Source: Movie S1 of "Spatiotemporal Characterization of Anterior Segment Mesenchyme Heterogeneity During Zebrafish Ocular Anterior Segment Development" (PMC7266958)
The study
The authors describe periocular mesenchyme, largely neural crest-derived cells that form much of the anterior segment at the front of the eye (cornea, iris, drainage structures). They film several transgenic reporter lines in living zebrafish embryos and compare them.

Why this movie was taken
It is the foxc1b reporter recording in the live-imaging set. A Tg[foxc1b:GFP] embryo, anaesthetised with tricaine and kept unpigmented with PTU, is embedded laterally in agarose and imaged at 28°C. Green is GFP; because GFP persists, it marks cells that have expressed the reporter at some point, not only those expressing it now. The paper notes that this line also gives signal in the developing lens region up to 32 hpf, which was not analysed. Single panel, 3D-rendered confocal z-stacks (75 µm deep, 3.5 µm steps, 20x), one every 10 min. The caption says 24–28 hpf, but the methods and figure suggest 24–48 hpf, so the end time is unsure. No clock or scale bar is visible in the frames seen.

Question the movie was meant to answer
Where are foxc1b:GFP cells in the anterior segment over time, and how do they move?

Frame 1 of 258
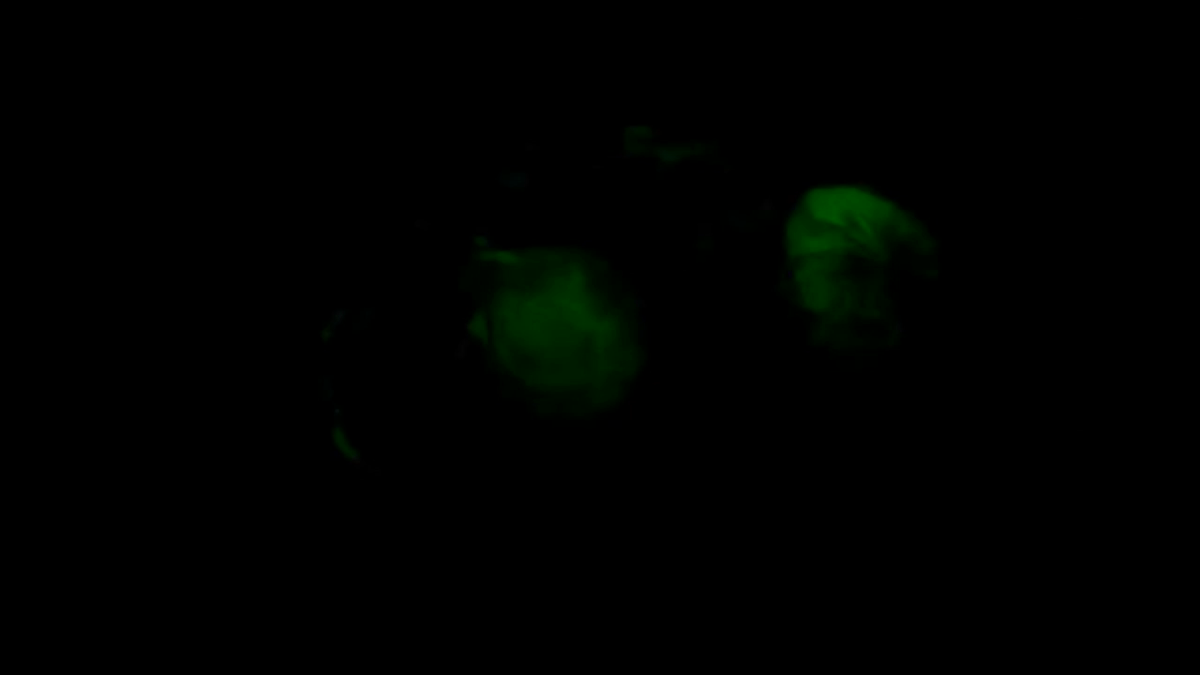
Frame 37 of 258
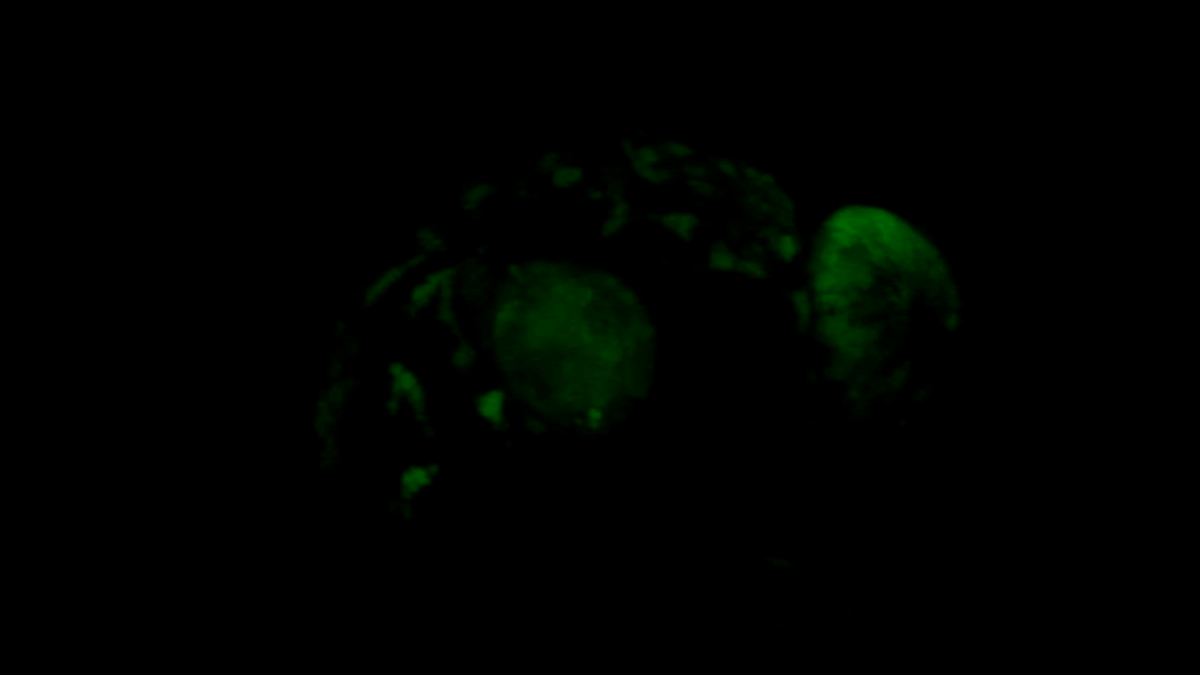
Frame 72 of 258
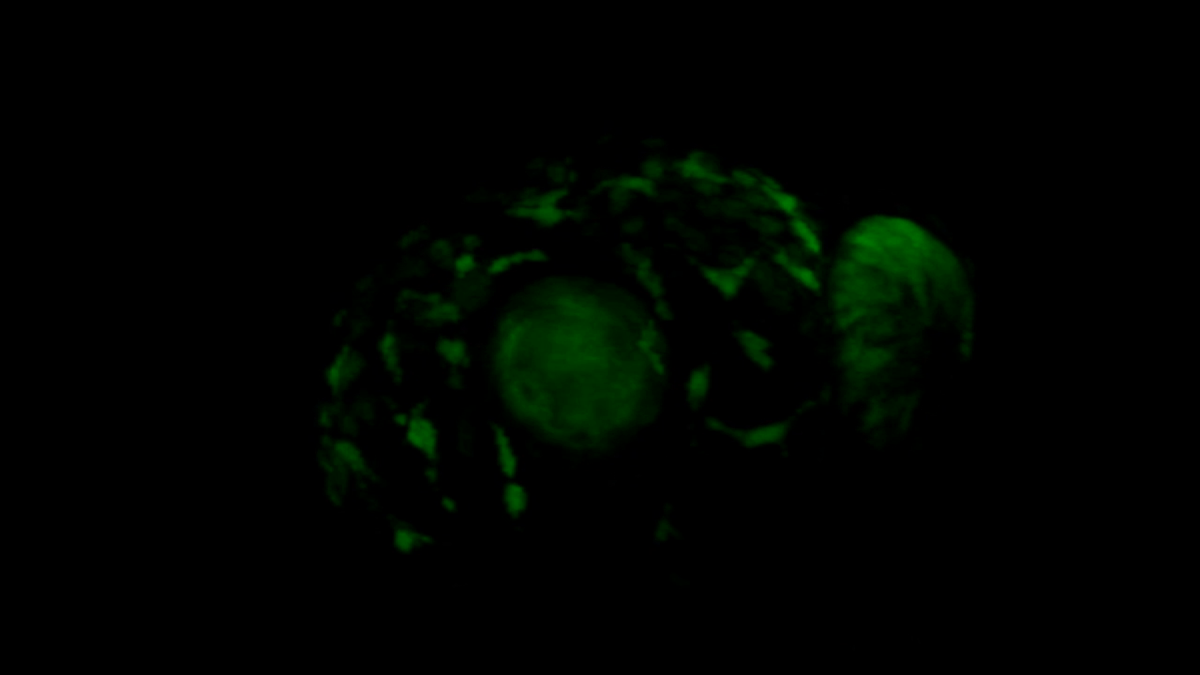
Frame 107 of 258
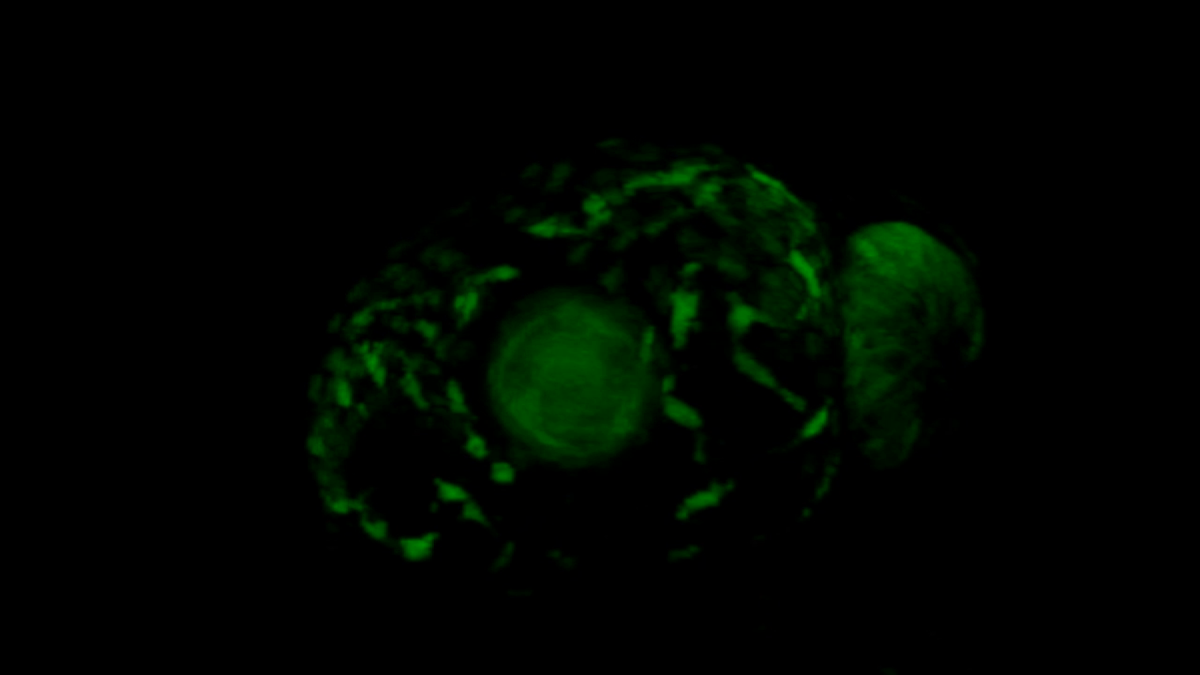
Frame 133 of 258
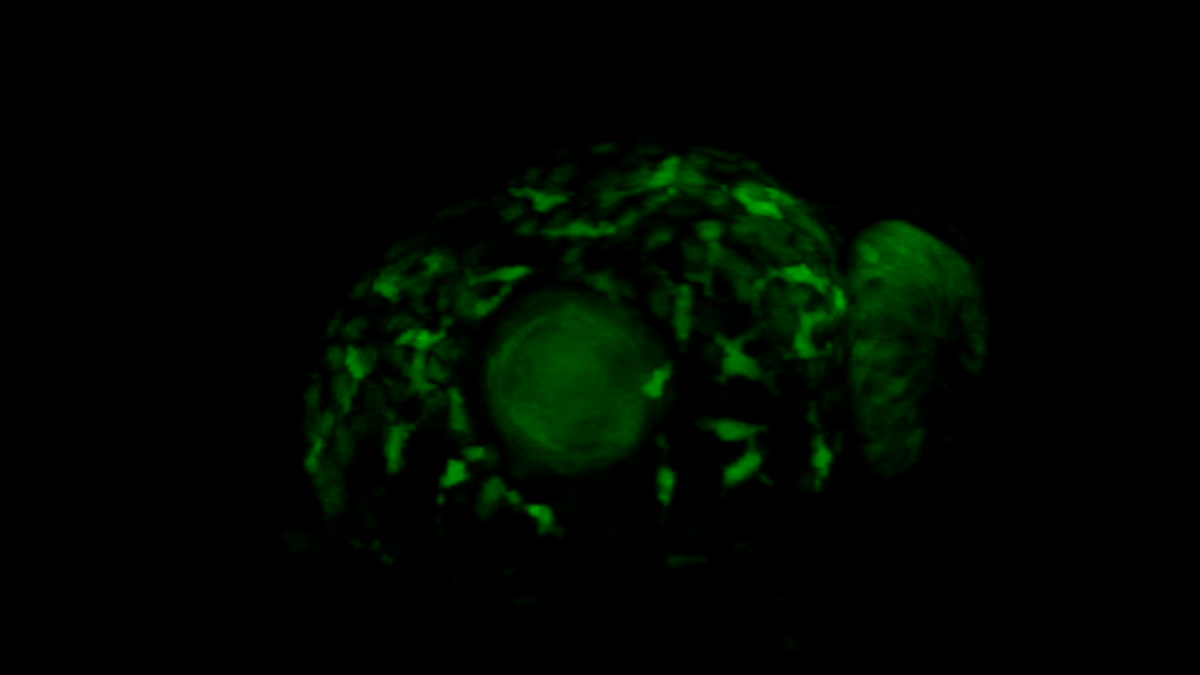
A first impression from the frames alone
An early cell reaches the ventral midline and then fades, so the midline may be an exit rather than a barrier. Seen: a strand on the nasal lens edge at 52 is followed by a cell with a tail at its lower end at 59, and an isolated cell well below the lens at 67. That profile is dim by 72-74 and not recognisable at 81-89; faint profiles are seen there again at 96-103. The midline stays sparse to the end, although both flanks feed toward it. Known: periocular mesenchyme enters the optic fissure, which opens ventrally. Inference: foxc1b:GFP cells may reach the midline and dive into the fissure, leaving the well-imaged depth. Sparse signal would then reflect through-traffic instead of failed arrival. Death, loss of GFP or tissue tilt are alternatives.

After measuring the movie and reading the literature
One cell fades below the lens, then returns
In one zebrafish embryo a labelled eye cell moved down past the lens edge and was lost from view for three time points, and a similar cell then appeared almost where it had vanished, so the movie does not show cells leaving for good through the gap in the eye.

This rests on one cell in one embryo, and the tests that would decide its fate, depth and a fissure marker, cannot be run on a rendered movie. The first reader proposed that cells reaching the ventral midline leave through the optic fissure.

The sighting is partly right. A labelled cell leaves the lower nasal lens edge at frames 57-61, moves ventrally about 85 pixels, dims and shrinks at 72-76, and is not recognisable at 77-91. Repeated frames make this four sightings and three blanks. The whole eye and lens do not dim, and the lens and olfactory pit barely move. But the cell lies about 90 pixels nasal of the lens centre, beside the midline. The midline is not simply empty either: labelled area under the lens is zero until frame 91, exceeds 500 pixels at 117-137, then fluctuates, staying below both flanks.

What follows counts against an exit. At 92-96 a compact profile of similar brightness appears 13 pixels from the loss, with no signal within 108 pixels just before. In the ventral band, 2 profiles vanish and 2 appear without a neighbour; each loss is followed by an appearance, 13 and 22 pixels away. A random placement would match the first loss about 4% of the time, a figure computed after the fact.

Most likely the cell slipped behind the visible depth at the curved rim and came back. Flattening of ventral profiles fits. Several measurements do not help: median brightness does not fall steadily with ventral position; the temporal pair is weak, since the first signal to return there is another cell; the nasal profile later dims again; and registration of the flanks cannot settle tilt. That the same cell returned is inferred. A different cell, death, or a dip into the fissure remain possible.

No comparable sequence was seen by eye in the foxd3 or sox10 movies, 0 of 2, and foxd3 cells fill the ventral gap. The authors' tracks omit this cell.

The source paper does not report the event; it describes stochastic migration and near equal distribution by 48 hpf, and its fixed foxc1b eyes have ventral cells by then. Travel of periocular cells through the fissure is established: foxd3-positive cells filmed moving adjacent to and through it, motile cells inside it, sox10-positive cells counted in it. The idea is therefore known, and this movie does not demonstrate it. The raw z-stack would be the next check.

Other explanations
Probabilities for the cell's fate: same cell returns to view about 55%; a different cell arrives from depth while the first has gone deep or into the fissure and stays away, about 20%; death or loss of GFP and a new arrival, about 15%; other about 10%.
Within these, the causes are untested:
1. One-way exit through the fissure (first reader): about 10%, inside the 20% group. For: such routes are published. Against: 1 of 1 nasal losses is followed by an appearance at the same spot; the cell is beside the midline; no marker.
2. A dip into the fissure and return: possible inside the 55% group, about 8%; not separable from surface curvature.
3. Death or GFP loss: dimming and shrinkage at 72-76 fit; no fragments seen; the faint flat profile below was present before the fading.
4. Local tilt: shifts of the temporal flank are 1-7 px downward or upward per step and of the nasal flank up to 5 px, lens bottom up to 4 px; these mix with cell movement, so tilt in depth is neither shown nor excluded.
5. Bleaching or global focus: under 3%.

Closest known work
Nearest: PMC5308778 (opened): foxd3-GFP zebrafish filmed 30-60 hpf; cells migrate adjacent to and through the ocular fissure and encircle the lens by 60 hpf. Same: live labelled neural crest at the ventral eye, fissure as a route. Differs: foxd3 rather than foxc1b, and the fissure is demarcated. Left as new here: only one foxc1b:GFP cell's loss and a nearby appearance, with no evidence that the fissure was involved.
PMC5826230 (opened): periocular cells of neural crest and mesoderm origin enter through the fissure before closure; motile cells filmed inside. Differs: lmx1b.1 and membrane labels, direct fissure view.
PMC8920261 (opened): sox10-labelled cells counted in the fissure at 24, 36, 48 hpf, some present by 24 hpf. Differs: fixed eyes.
PMC10079958 (opened): foxc1b:GFP atlas; no fissure traffic in the passages found.

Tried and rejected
Global dimming, bleaching, focus: rejected. Whole-embryo drift: rejected, 0-3 px. Repeated frames: present, do not create the event. The temporal cell as a clean second case of loss and return: withdrawn in part; its first returning signal is another cell. A steady fall in brightness with ventral position: not supported by the medians. Rim tilt by registration: inconclusive. Lens area by threshold: unusable after frame 140. Repeat in foxd3 and sox10: not seen by eye; not tracked. Pitx2 and lmx1b.1: surveyed only. Conversion to hours or micrometres: not done; S6 has 94 detected changes against 52 time points here.

